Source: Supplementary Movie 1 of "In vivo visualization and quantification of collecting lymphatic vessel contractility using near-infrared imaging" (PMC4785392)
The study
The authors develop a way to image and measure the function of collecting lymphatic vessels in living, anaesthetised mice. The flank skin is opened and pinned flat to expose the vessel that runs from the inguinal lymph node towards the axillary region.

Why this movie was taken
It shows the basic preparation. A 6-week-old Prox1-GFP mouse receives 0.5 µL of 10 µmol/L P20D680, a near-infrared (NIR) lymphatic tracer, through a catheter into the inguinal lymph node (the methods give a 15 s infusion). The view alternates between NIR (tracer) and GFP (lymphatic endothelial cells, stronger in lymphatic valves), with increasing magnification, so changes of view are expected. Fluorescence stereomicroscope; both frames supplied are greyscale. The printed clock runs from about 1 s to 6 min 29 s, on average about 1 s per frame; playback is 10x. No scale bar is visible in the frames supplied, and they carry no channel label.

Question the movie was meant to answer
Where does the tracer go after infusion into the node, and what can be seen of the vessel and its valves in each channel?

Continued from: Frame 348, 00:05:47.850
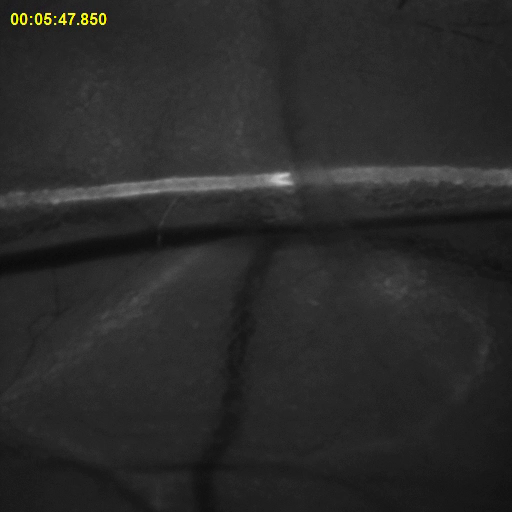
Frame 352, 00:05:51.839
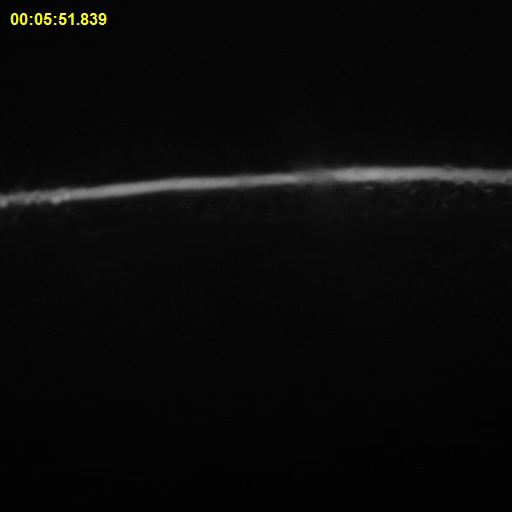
The collector carries P20D680 lymph in an unbroken column across the valve. The channel has returned to NIR at the same framing, so the switch from wall to lymph is not a vessel change. Axillary to the valve the tracer column is somewhat thinner than the Prox1-GFP wall was at its narrowest moments, although the same segment may now be at any phase of its 5 s stroke. Calibre change therefore contributes to the mismatch between channels but need not be all of it: tracer seen through the thin edges of a rounded lumen is faint, and the column would look narrower than the wall even if it filled the vessel.

The column is thinner at the valve and dimmer just axillary to it, perhaps because the leaflets that were seen opening and closing in GFP narrow the channel there. Their position cannot be told in NIR; an open valve, or a briefly closed one with tracer on both sides, could look similar.

Tracer persists, dimmed, beneath the crossing band, supporting attenuation over a missing wall. A bead near the axillary end appears in both channels, fitting a fat cell bending light. The adjoining blood vessel shows no tracer. One NIR moment cannot show flow or a stroke.

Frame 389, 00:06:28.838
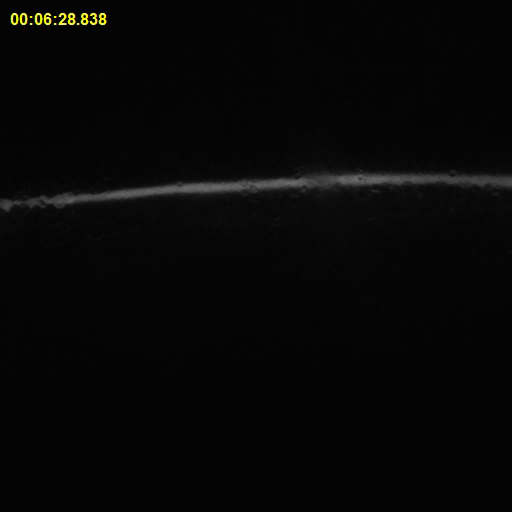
The collector pumps steadily on both sides of the valve, now seen as rhythm in the lymph itself. After a brief loss of focus near 5:58, the P20D680 column just axillary to the valve is broadest at about 6:01, 6:06, 6:11, 6:16, 6:21 and 6:26 and thin about halfway between. That is one stroke every 5.0 s, or 12 per minute, matching the wall's rhythm in GFP. At each stroke the column loses nearly 40% of its width and of its brightness; in a round vessel that would be more than half its volume. Fat-cell outlines stay sharp at both thin and broad moments, so focus cannot explain this.

The node-side segment keeps the same rhythm about a second later, a fifth of a cycle rather than full alternation. It is fullest as the axillary segment starts to narrow, and it empties as that one refills. With the valve closing during axillary narrowing, as the GFP view indicated, this is the order expected for forward transfer, though flow itself is not measured.

The strokes are earliest beside the valve. They reach the axillary end of the view about 0.6 s later and the node-side end over a second later, so contraction may start near the valve and spread both ways, or the node-side delay may be passive filling.

Each stroke leaves a continuous thread of tracer, so emptying is partial, and no leakage is evident.

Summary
The inguinal node takes in fluid and passes it to one efferent collector, which pumps it toward the axilla. P20D680 appeared in the node at 14–15 s, entered the collector at about 29–31 s, waited at a probable valve until 36–37 s, just after a second surge of tracer in the node, then advanced in steps and left the first field between about 55 and 66 s. Infusion pressure may explain part of this filling.

Pumping is visible almost from the start. Near the node, segments filled and abruptly emptied every 6–9 s (0:45–1:45); near the elbow strokes came about 7 s apart (2:00–2:14); and in the magnified stretch they came every 5–6 s, both in the lymph (3:15–4:47, 5:52–6:29) and in the Prox1-GFP wall (4:52–5:48). The axillary segment's column lost nearly 40% of its width per stroke. The V-shaped valve closed at 5:33, 5:42–5:43 and 5:47, just as the axillary segment began to narrow. Wall muscle, itself unlabelled, probably drives the strokes. Emptying was partial and net flow was not measured.

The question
The movie answers most of the question clearly. Tracer goes from the node into a single collector running toward the axilla (1:45), and is followed to about 2:14, where the vessel probably dives deeper; its destination is not shown. NIR shows the lymph column, its uneven filling and its strokes, but not the wall. GFP shows the lining, its contraction, bright foci that are valves or probable valves (one at the tracer's early stopping point, 2:53; others at 3:00 and 4:52), leaflets that open and close (5:23–5:48), and surrounding networks without clear tracer filling; one faint side branch near the elbow is uncertain. Channels alternate, so wall and lymph are never compared at the same moment.

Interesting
1. Segments on either side of the V-shaped valve keep one rhythm, with the node side about a second behind (6:00–6:29). Contraction could start near the valve and spread both ways, or the node side could fill passively behind a closed valve. The lag is fairly sure, its cause is not. Faster recording of both diameters with muscle calcium imaging would separate them.

2. Tracer stopped for two to three seconds at a spot that stayed bright as a fixed swelling, divides two segments with different timing and carries a Prox1-GFP focus. A valve may have held lymph until upstream pressure rose. That it is a valve is likely; that it caused the pause is less sure. Repeating the infusion at several pressures with simultaneous GFP would test whether fronts pause at such foci.

3. Segments differ in rhythm: 6–9 s near the node, 5 s at the valve, and about 9 s with small amplitude in the brightest stretch. Local stretch or loading may set each pacemaker, or fat cover and depth may hide strokes. The difference is moderately sure, its cause a guess. Recording the segments together while changing inflow pressure would test it.

